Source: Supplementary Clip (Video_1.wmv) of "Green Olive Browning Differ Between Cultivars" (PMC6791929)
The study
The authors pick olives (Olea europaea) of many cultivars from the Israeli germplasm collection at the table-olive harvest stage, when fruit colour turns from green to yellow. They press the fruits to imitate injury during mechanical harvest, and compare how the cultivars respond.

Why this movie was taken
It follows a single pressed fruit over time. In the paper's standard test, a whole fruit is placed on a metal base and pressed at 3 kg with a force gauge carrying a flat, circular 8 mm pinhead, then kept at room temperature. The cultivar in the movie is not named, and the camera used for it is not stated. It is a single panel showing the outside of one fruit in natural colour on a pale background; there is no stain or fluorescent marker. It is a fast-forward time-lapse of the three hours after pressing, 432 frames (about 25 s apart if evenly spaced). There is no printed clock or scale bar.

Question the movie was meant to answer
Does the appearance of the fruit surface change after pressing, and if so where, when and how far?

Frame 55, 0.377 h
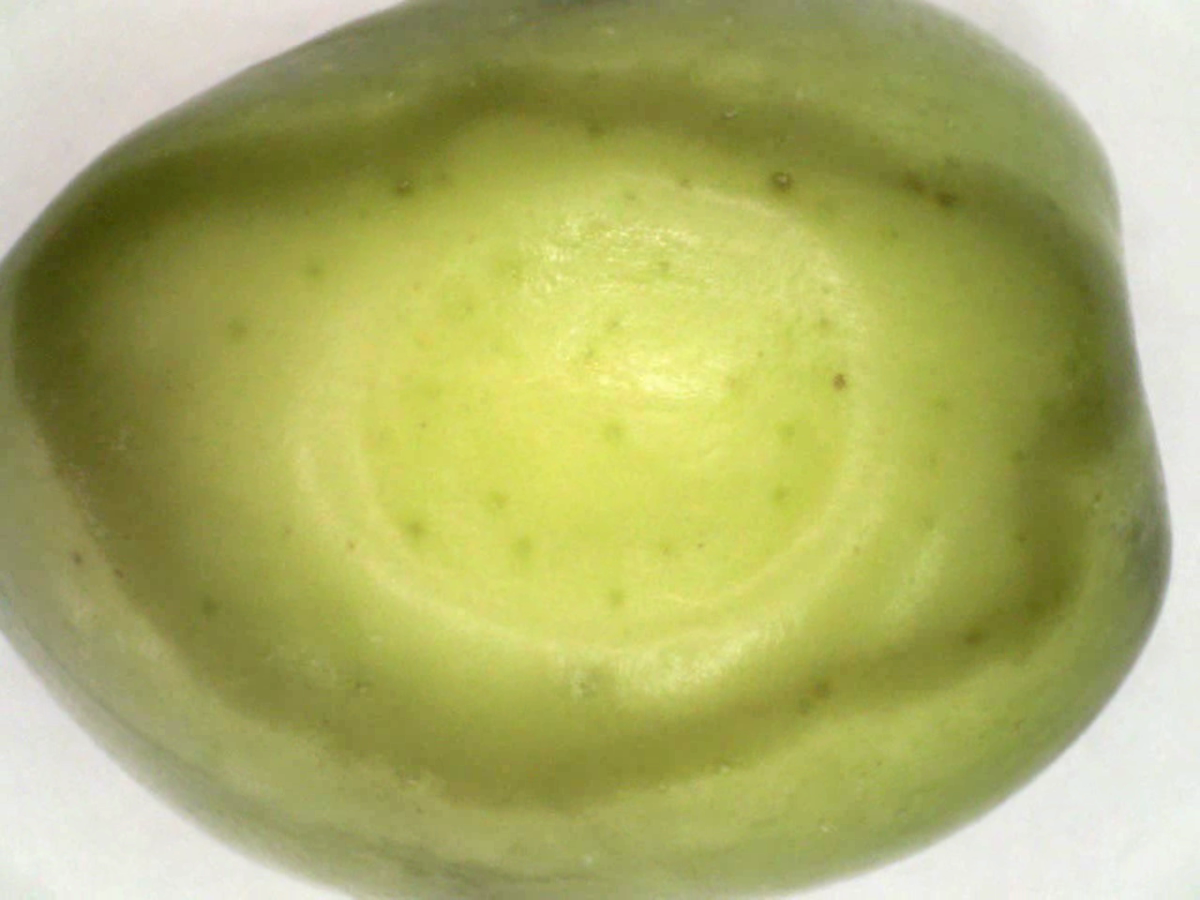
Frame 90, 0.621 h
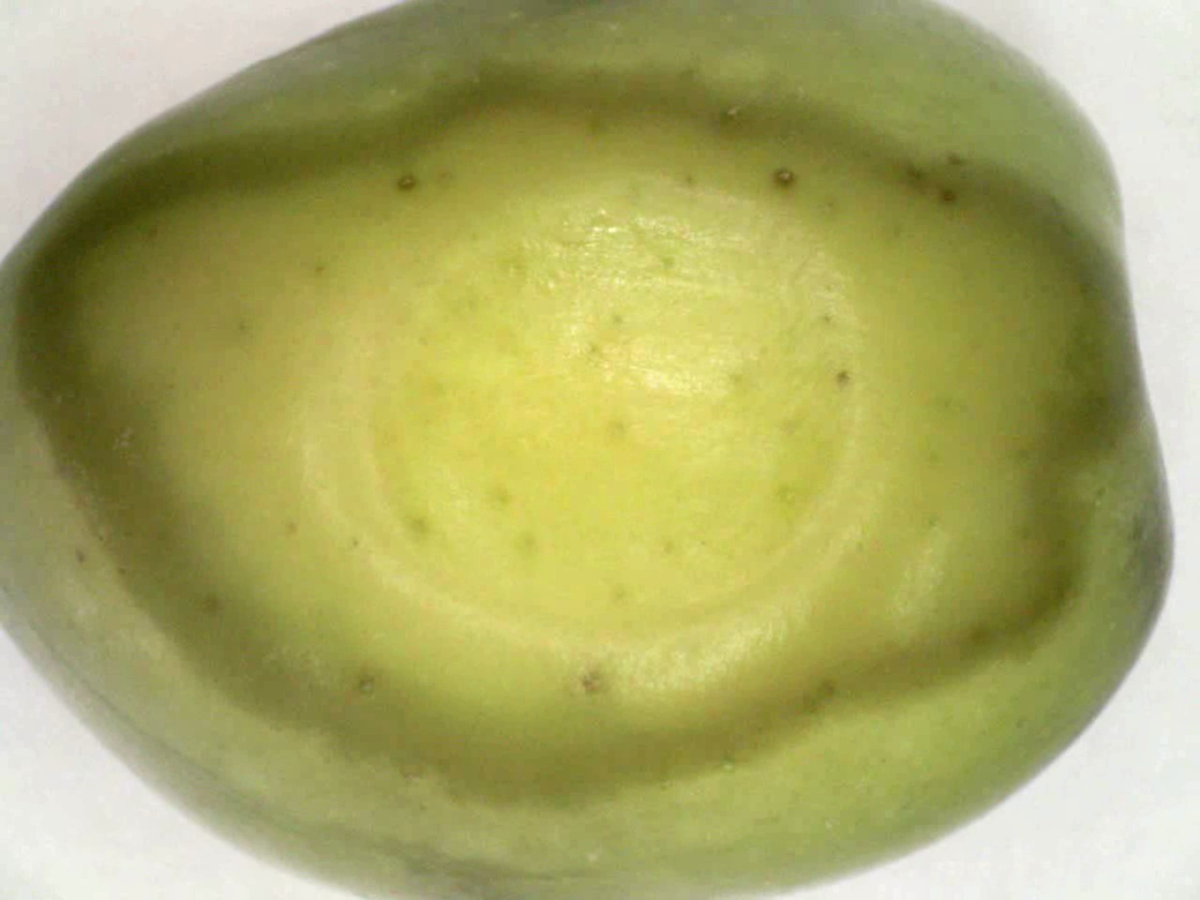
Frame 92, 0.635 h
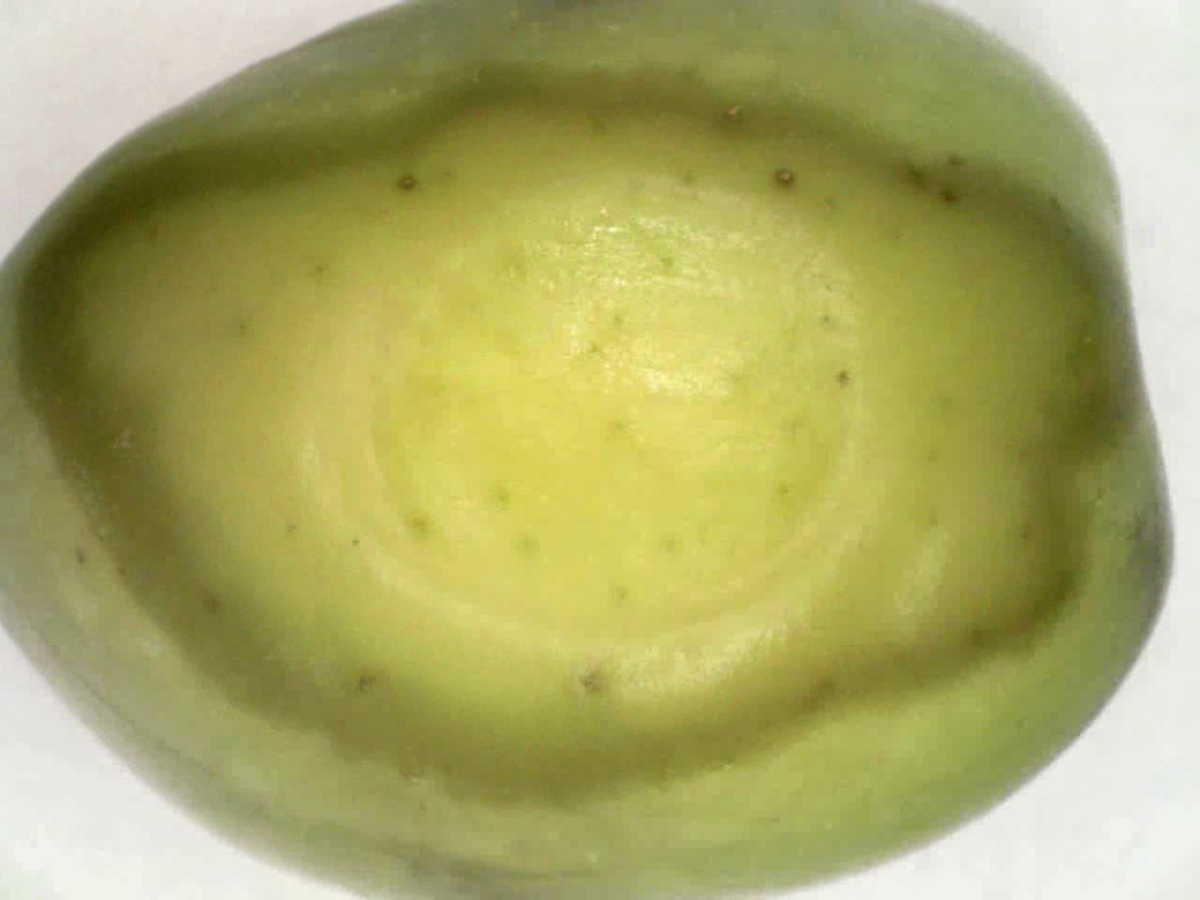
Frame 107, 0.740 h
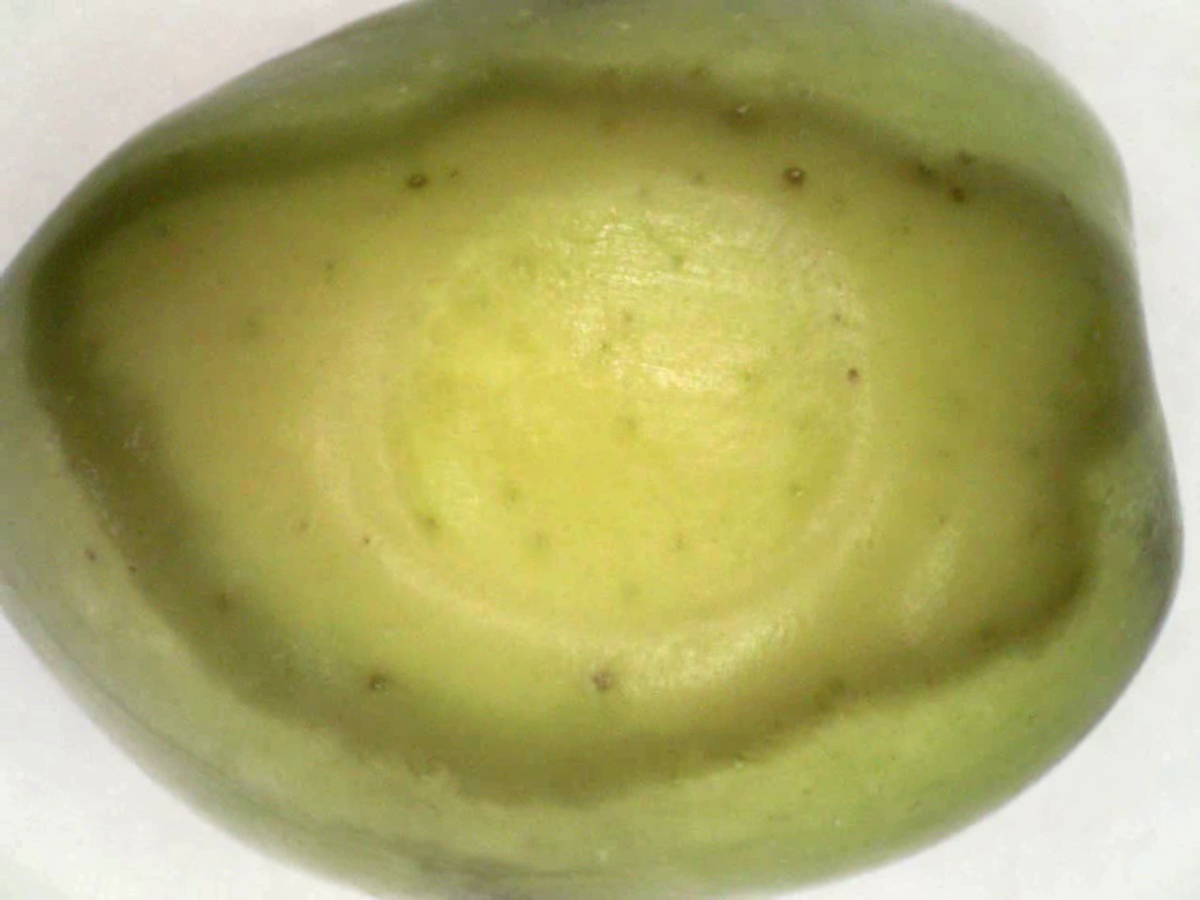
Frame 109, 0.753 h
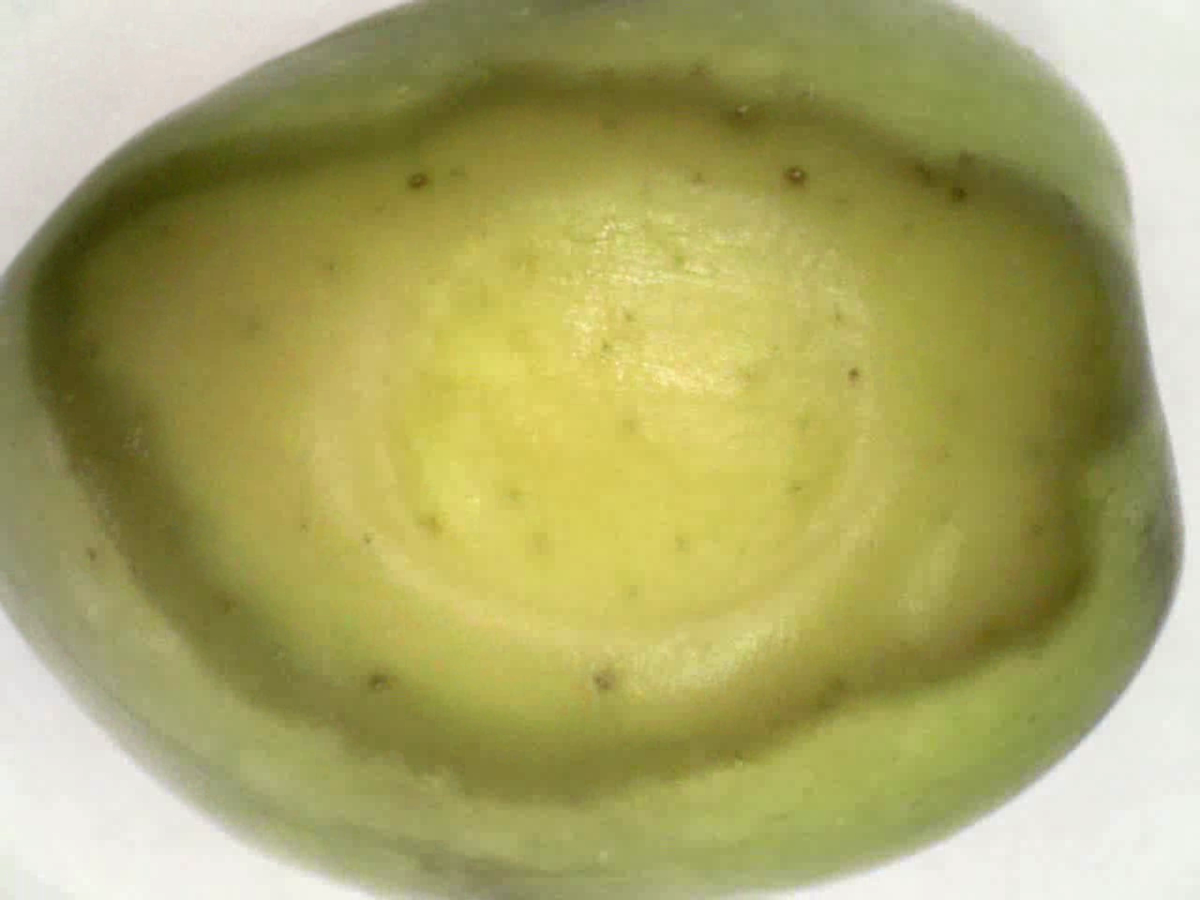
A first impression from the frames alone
Bruised flesh seems to turn paler before it browns, and the pale zone widens outward from the imprint. Seen in frames: at about 0.08 h a broad, diffuse dark-olive zone covers much of the narrower end. By 0.5-0.7 h much of it has become pale yellow-tan, so the darkness shrinks outward into a narrow, sharp olive band. The same flesh later becomes the darkest brown. Plain pigment accumulation should only darken tissue, so an earlier process with the opposite optical effect seems to come first. The notes recorded loss of green here but not this brightening or its outward direction. Inference: (a) chlorophyll is bleached in broken cells; (b) leaked sap drains or is reabsorbed, so air spaces scatter light again; (c) leaked oil, or proteins precipitated by activated oleuropein, makes the flesh more opaque. Oleuropein activated by glucosidase is known to crosslink proteins in privet; that this happens here is a guess. Rebound of the dented surface could also change the shading.

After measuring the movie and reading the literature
One side of bruised olive pales before browning
On one side of one pressed olive, the bruised flesh first darkened slightly, then grew a little paler in a band that moved outward from the dent over roughly 20 to 60 minutes, and only then turned brown.

When an olive is pressed, broken cells mix phenolics with oxidising enzymes and the flesh browns. The source paper describes this clip only as green turning brown. The first reader suspected that bruised flesh pales first and that the pale zone widens outward. That is true of one side of this one fruit, not of the bruise as a whole.

After registration on 166 skin marks and shading correction, 5 of 18 sectors around the bruise, all adjoining at the narrower and lower-left side, show red brightness recovering from a minimum, later with distance from the imprint; 13 sectors do not, and only 2 of 18 have rises above 4%. Median brightness of the whole bruise only falls, so contrast with the darkening band supplies much of the impression.

Where it occurs the sequence is clear. Flesh midway between imprint and margin falls to 0.944 of its starting red by frame 60, returns to 0.993 by frame 130, then browns to 0.873. Nearer the imprint recovery is earlier and overshoots by 3-4% relative to neighbouring skin. In the outermost strip measured (d 8-12) there is none, and this becomes the dark rim. Half-rise moves from frame 45 to 149 in the clearest sector, roughly 19 to 62 minutes if frames are evenly spaced. Whether the front slows depends on the range fitted, so I do not claim it.

Bad frames are confined to 91 and 108-109. A 2.2 px misregistration could change red by only 1.2%. Unbruised skin does brighten before correction; afterwards 5 of 5 skin sectors rise under 1%. One warning remains: the fruit drifts up and right, and the effect lies on the opposite side. In-plane strain is about 0.3% by frame 97, but surface height cannot be measured, so I give geometry 20%.

The cause is untested. Early darkening that lowers blue most and red least resembles water-soaking; the recovery, about 6% in red and blue and 1-2% in green, could be returning scatter with green loss (45%) or chlorophyll loss (25%). The blue evidence is weak because blue also rises on unbruised skin. Nor can the movie tell a travelling change from harder-crushed cells reacting sooner.

The paper does not report or plot this; Figure 2 shows compatible dark rims at 3 h, and Figures 1, 4 and 5 give no time course. The nearest paper opened, on bruised peach, finds falling scattering but no recovery. Polarised, 670 nm and near-infrared imaging with surface profiling on several fruits would decide it.

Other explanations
1. Chlorophyll loss or pheophytin formation in broken, acid-mixed cells (about 25%). FOR: red and blue rise while green barely changes; acid turns olive chlorophyll olive-brown or yellow. AGAINST: does not explain the dark phase; green also rises a little near the imprint. May act together with the leading explanation.

2. Dent rebound, rolling or shading (about 20%, raised after the sector test). FOR: the fruit drifts up and right (about 17 px up and 25 px right at most) and the passing sectors lie on the opposite, lower-left side; unbruised skin drifts up 2-3% in red. AGAINST: adjoining unbruised skin rises only 0.4-0.9% after correction (sectors at 160 and 200 deg); marks show about 0.3% in-plane strain by f97 while the edge moves past them; pure shading would change channels equally. Local height change is untested.

3. Exposure or white-balance steps (<3%). Glitches only at frames 91 and 108-109; half-rise times fall before, between and after them.

4. Registration error (<3%). A 2.2 px shift gives at most 1.2%. The left-side residual of -1.2 px at f160 would slightly favour false brightening.

5. Oleuropein-protein precipitation or oil leakage alone (about 4%): untested.

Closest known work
Nearest opened: PMC7916705 (passages read), bruised peach at 0, 4 and 24 h. Same: optical change before visible colour, scattering falls. Differs: no recovery and no front. It cites Gao et al. 2021 (kiwifruit, not opened), where scattering first fell then rose, with measurements over 16 days in the near infrared.
PMC6791929 (source, passages read): green to brown only.
PMC10674536 (passages read): olive bruises darken in storage.
PMC10525835 (passages read): PPO and browning in crushed olives.
PMC10534587 (passages read): chlorophyll to pheophytin in processed olives, not bruises.
PMC10606016 (passages read): cell-death zone in apple within 90 s.
Jimenez et al. 2011 and 2016 on olive bruise timing are cited in the source but were not found by my searches or read.
Left as new: the dark, paler, brown sequence within an hour or so, later further out, on one side of one olive.

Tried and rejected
- Claim for the whole bruise: rejected, 13 of 18 sectors fail and median luminance only falls.
- Slowing, diffusion-like front: withdrawn, as the best law depends on the range fitted. No diffusion coefficient; there is no scale bar.
- Blue/green ratio as a shape-independent test of the front: not specific.
- Phase-correlation registration: under-corrected the drift; replaced by skin marks.
- Steepest-gradient edge tracking: jumped between edges.
- R/G onset against front time: rho -0.08; no order of green loss and paling is claimed.
- Checks stopped on script errors and were rerun as 9 and 39.
- Searches for early paling in bruises and for oleuropein crosslinking gave no match.

